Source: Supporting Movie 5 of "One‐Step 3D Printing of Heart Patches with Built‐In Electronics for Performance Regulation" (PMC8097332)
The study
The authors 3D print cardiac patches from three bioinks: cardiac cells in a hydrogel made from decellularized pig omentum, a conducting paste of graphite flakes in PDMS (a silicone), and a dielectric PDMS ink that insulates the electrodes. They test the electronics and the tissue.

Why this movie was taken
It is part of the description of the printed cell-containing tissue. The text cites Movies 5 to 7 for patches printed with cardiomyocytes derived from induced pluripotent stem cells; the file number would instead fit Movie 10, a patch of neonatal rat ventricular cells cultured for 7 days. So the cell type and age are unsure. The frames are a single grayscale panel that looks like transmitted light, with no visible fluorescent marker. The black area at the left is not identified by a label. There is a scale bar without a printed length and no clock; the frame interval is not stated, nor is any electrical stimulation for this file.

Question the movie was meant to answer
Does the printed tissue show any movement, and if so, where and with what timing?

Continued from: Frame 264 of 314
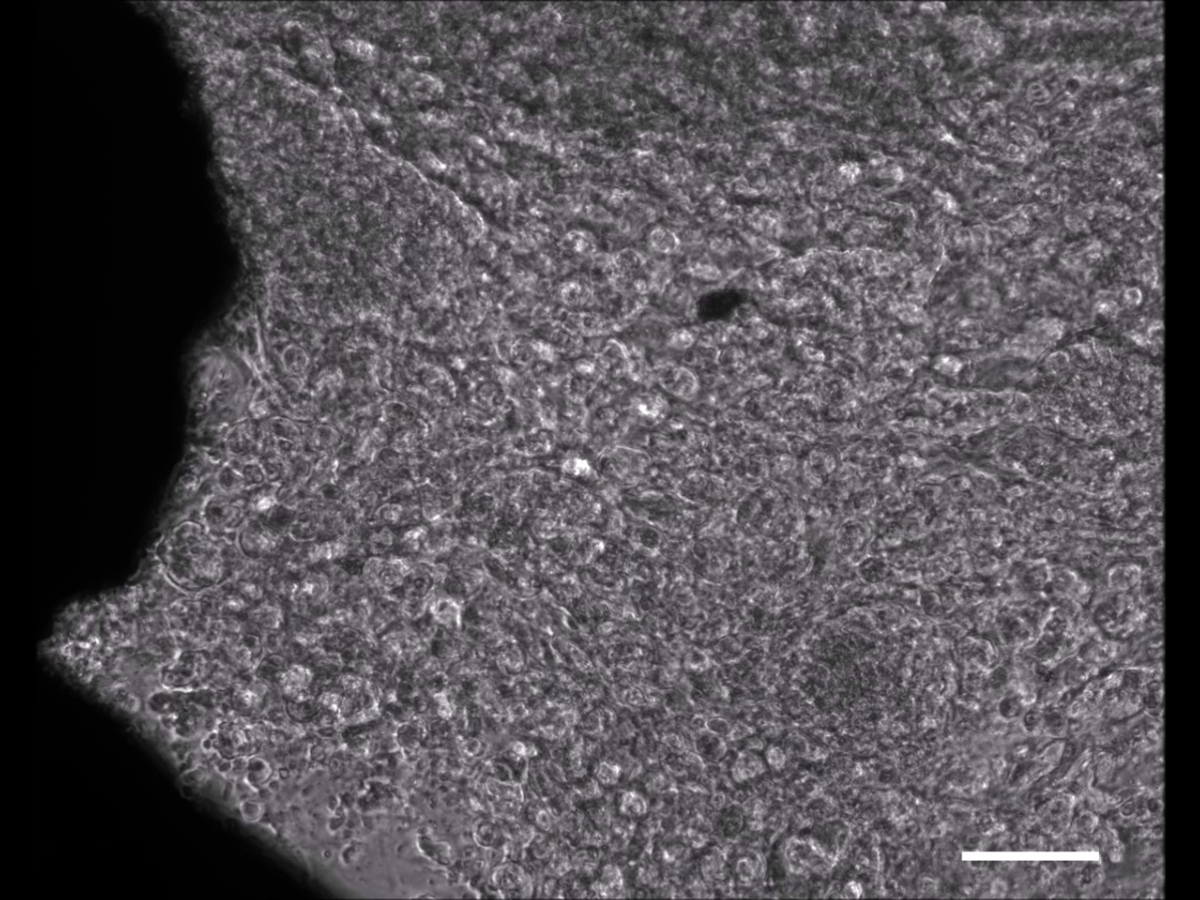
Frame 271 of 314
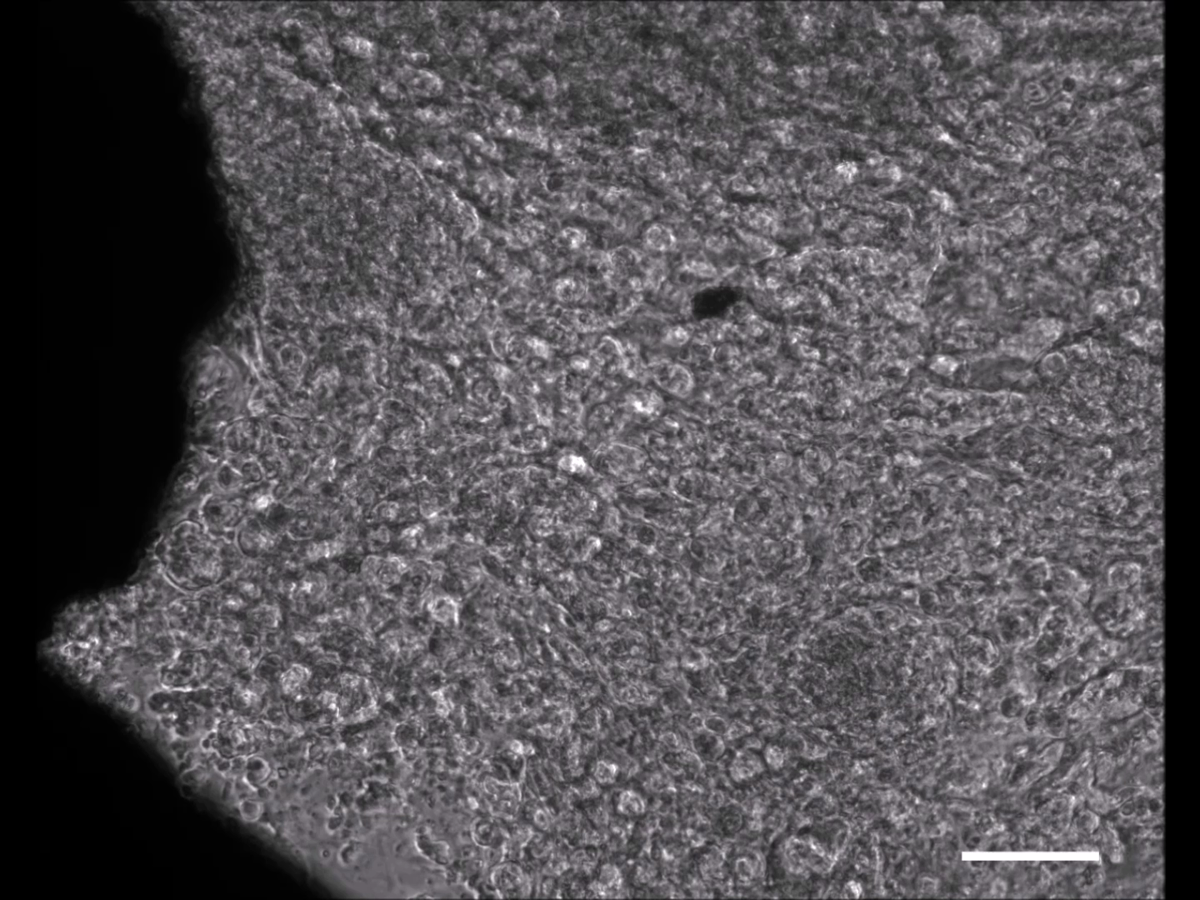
The wedge's contraction and the first site's relaxation overlap. Between frames 264 and 271 the wedge shrinks from about 1.4% to 3.4% below its resting area, and the opaque body, the brightest rounded cell and their neighbours are dragged toward it by roughly a fifth of a cell's width. The tissue beyond the opaque body stays contracted until about frame 269, then starts to lengthen; the far lower tissue has already released most of its shortening. Cells beyond the opaque body move almost as far as the centre, and upper border and lower cells about half as far. The diagonal tissue edge loses continuity again.

The centre moves throughout but fastest in the last two frames, when the wedge's pull and the first site's release act in the same direction. The quickening therefore needs no sudden new activation. Up to that point the first site was still short, so the inward move began as a second contraction and recoil only added to it.

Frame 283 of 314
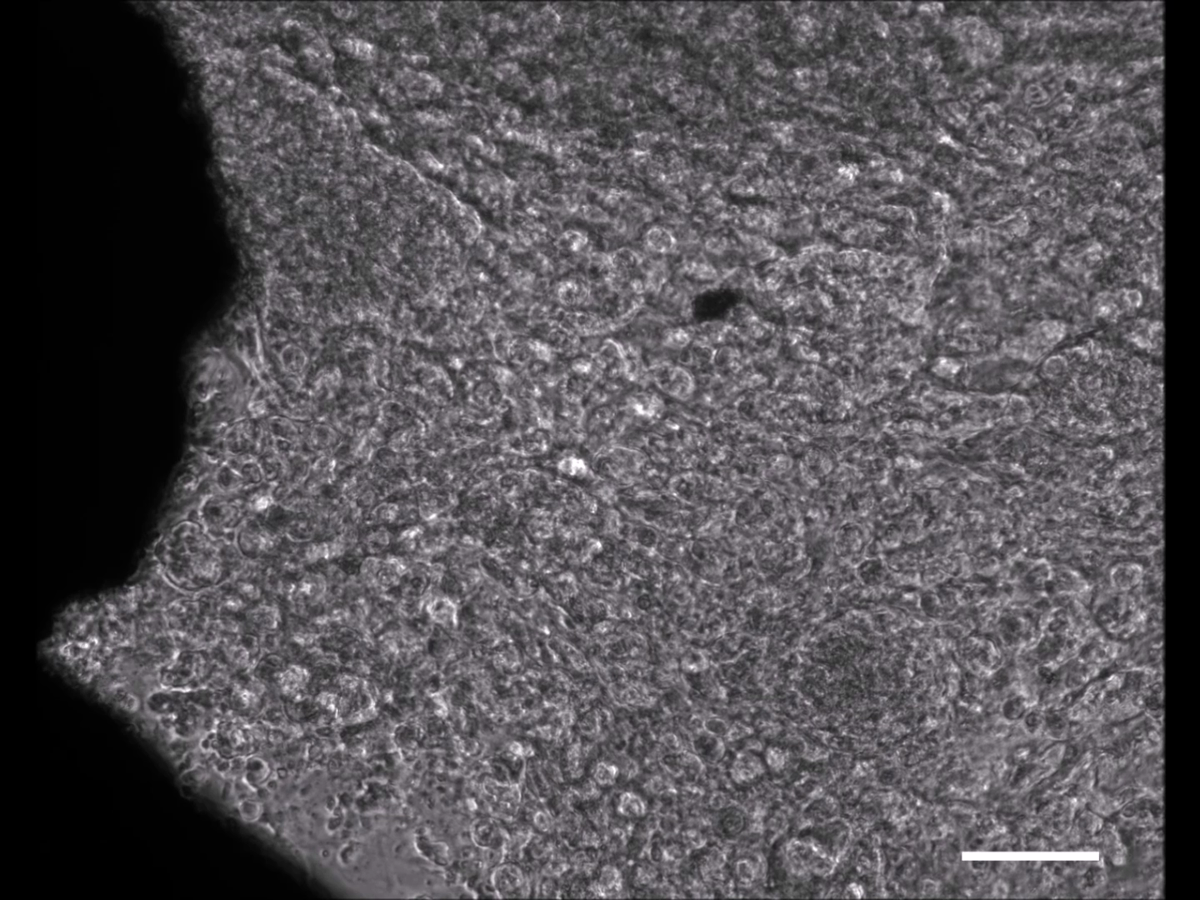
The sixth beat ends as the second and fourth did: the first site finishes relaxing, then the wedge peaks and relaxes. The tissue beyond the opaque body recovers its area by about frame 277, when the wedge is almost 4% smaller than at rest and the centre lies furthest inward. From about frame 280 the wedge re-expands, and by frame 283 the opaque body and brightest rounded cell have moved back by roughly an eighth of a cell's width, outward and toward the lower tissue. Upper border cells return by about three quarters as much, and the diagonal tissue edge sharpens.

The return comes about 26–28 frames after the beat began, as in the second and fourth beats, and again it matches lengthening of the wedge. That supports a local contraction there followed by relaxation, with elastic recoil of the gel assisting. The movement is spread over several distinct images, so the order of the two sites, first beyond the opaque body and then the wedge, is resolved and not a product of sparse sampling.

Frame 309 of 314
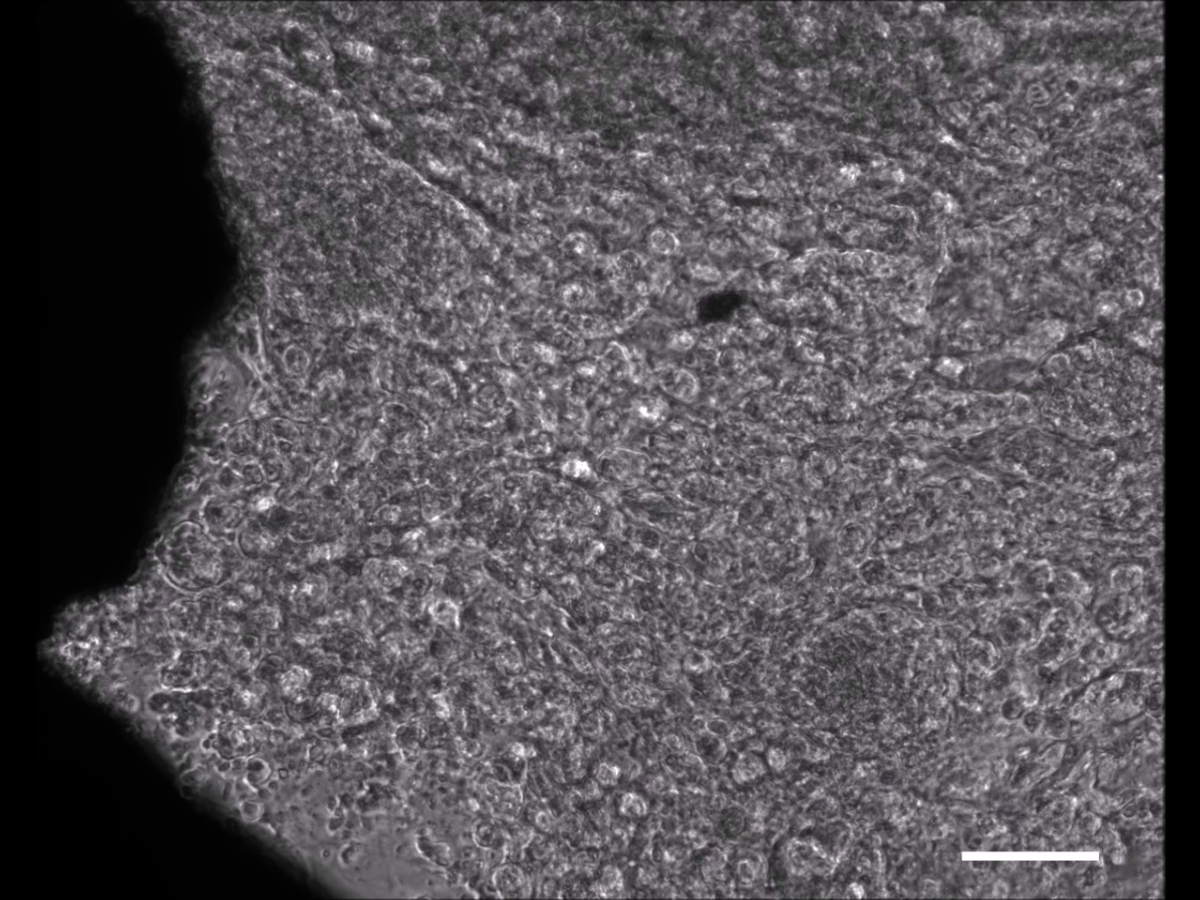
The tissue completes its sixth beat, rests, then starts its seventh on schedule. The wedge finishes re-expanding and the central cells settle by about frame 289, and both sites then rest until about frame 305. By frame 309 the tissue beyond the opaque body and the far lower tissue have shrunk by about 1.5%, and the opaque body, the brightest rounded cell and their neighbours have moved away from the black region by roughly a tenth of a cell's width. Border cells move less than half as far, and the wedge is stretched by about 0.6%.

Starts near frames 53, 103, 154, 205, 255 and 306 give five intervals of about 50 frames. Such regularity points to a single trigger for the first site, either pacemaking cells or outside pacing. The wedge has contracted only in the second, fourth and sixth beats, so the whole pattern repeats about every 100 frames. The true rate stays unknown without the frame interval.

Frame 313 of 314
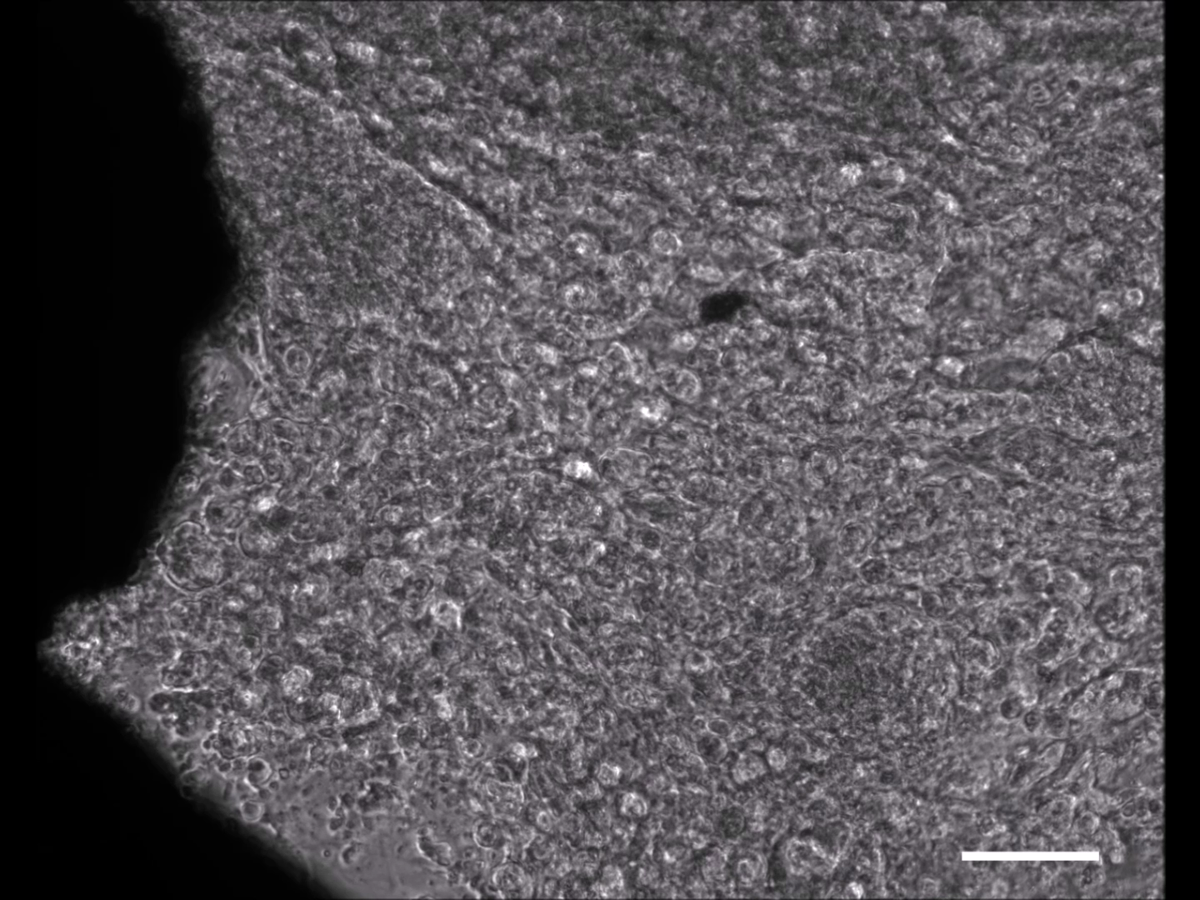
The first site is still contracting in the seventh beat, and the pull deepens. Between frames 309 and 313 the tissue beyond the opaque body shrinks further, to about 3.4% below its resting area, and the opaque body, the brightest rounded cell and nearby round cells move a little further from the black region, by less than a tenth of a cell's width. Border cells move about half as far. That fits cardiomyocytes beyond the opaque body still developing tension.

The wedge is still being stretched, to about 1% above its resting area, and shows no sign of turning. In the second, fourth and sixth beats it had stopped stretching and begun to shrink by this stage, some seven frames after the start. Its silence here fits the alternation seen so far, although the movie ends before a later contraction can be excluded. Overall, the printed tissue contracts regularly at one site and at every second beat also at another; what triggers the first, and what links the second to it, stay unknown.

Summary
The printed tissue beats through two contracting sites joined by the shared omentum gel. The first lies just beyond the opaque body, with the far lower tissue. It loses about 4% of its area in each beat, starting near frames 53, 103, 154, 205, 255 and 306; another beat is in progress as the movie opens. It pulls the centre away from the black region by up to a fifth of a cell's width. The second site is the finer-grained wedge between the black region and the diagonal tissue edge. It shrinks by about 4% only in the second, fourth and sixth beats, starting about seven frames after the first site, and drags the centre inward and sideways past its resting position. In the other complete beats the wedge is merely stretched by about 1% and the centre recoils to rest. Calcium-driven sarcomere shortening is the likely motor, known from other work and not measured here.

The resting position lies between the outward and inward extremes: the tissue sits there, still, between all beats. The outward shift is therefore contraction of the first site, the inward overshoot is contraction of the wedge, and each return is relaxation with elastic recoil.

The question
The tissue clearly moves, by local strain and not drift. Displacement is large in the centre, but shrinkage, which better marks the pulling cells, is strongest beyond the opaque body and in the wedge. The first site repeats about every 50 frames and the wedge about every 100, with a delay of about seven frames between them. Within the first site the onset is shared to within a frame or two. The true rate, the trigger (spontaneous or paced), the cell type and electrical coupling cannot be determined.

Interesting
The wedge answers every other beat. Two-to-one conduction block, slow recovery of its cells, or a slower pacemaker locked to half the rate could explain this. Stretch alone does not, since the wedge is stretched at least as much in the beats it skips. I have high confidence in the pattern, three responses and two complete failures, and little in the cause. In two fluorescence movies of the same study, regions of a patch also activate at different times or different numbers of times, so incomplete synchrony is not unique to this field. Calcium or voltage imaging of both sites, with slower pacing to see whether the wedge then follows every beat, would test it.

The opaque body and central cells move most visibly yet shrink little; they sit between two sites and are towed by each in turn. Displacement alone would misplace the contraction. I have high confidence; strain mapping before and after blebbistatin, which blocks myosin, would test whether both shrinkages are active.

The diagonal edge loses continuity only while the wedge contracts, so the wedge probably thickens, tilts or folds there. I have moderate confidence; fast volumetric imaging would test it. The black region's own outline stays nearly fixed while upper border cells move about half as far as the centre, which suggests a stiff structure, perhaps an electrode, with tissue partly attached to it.

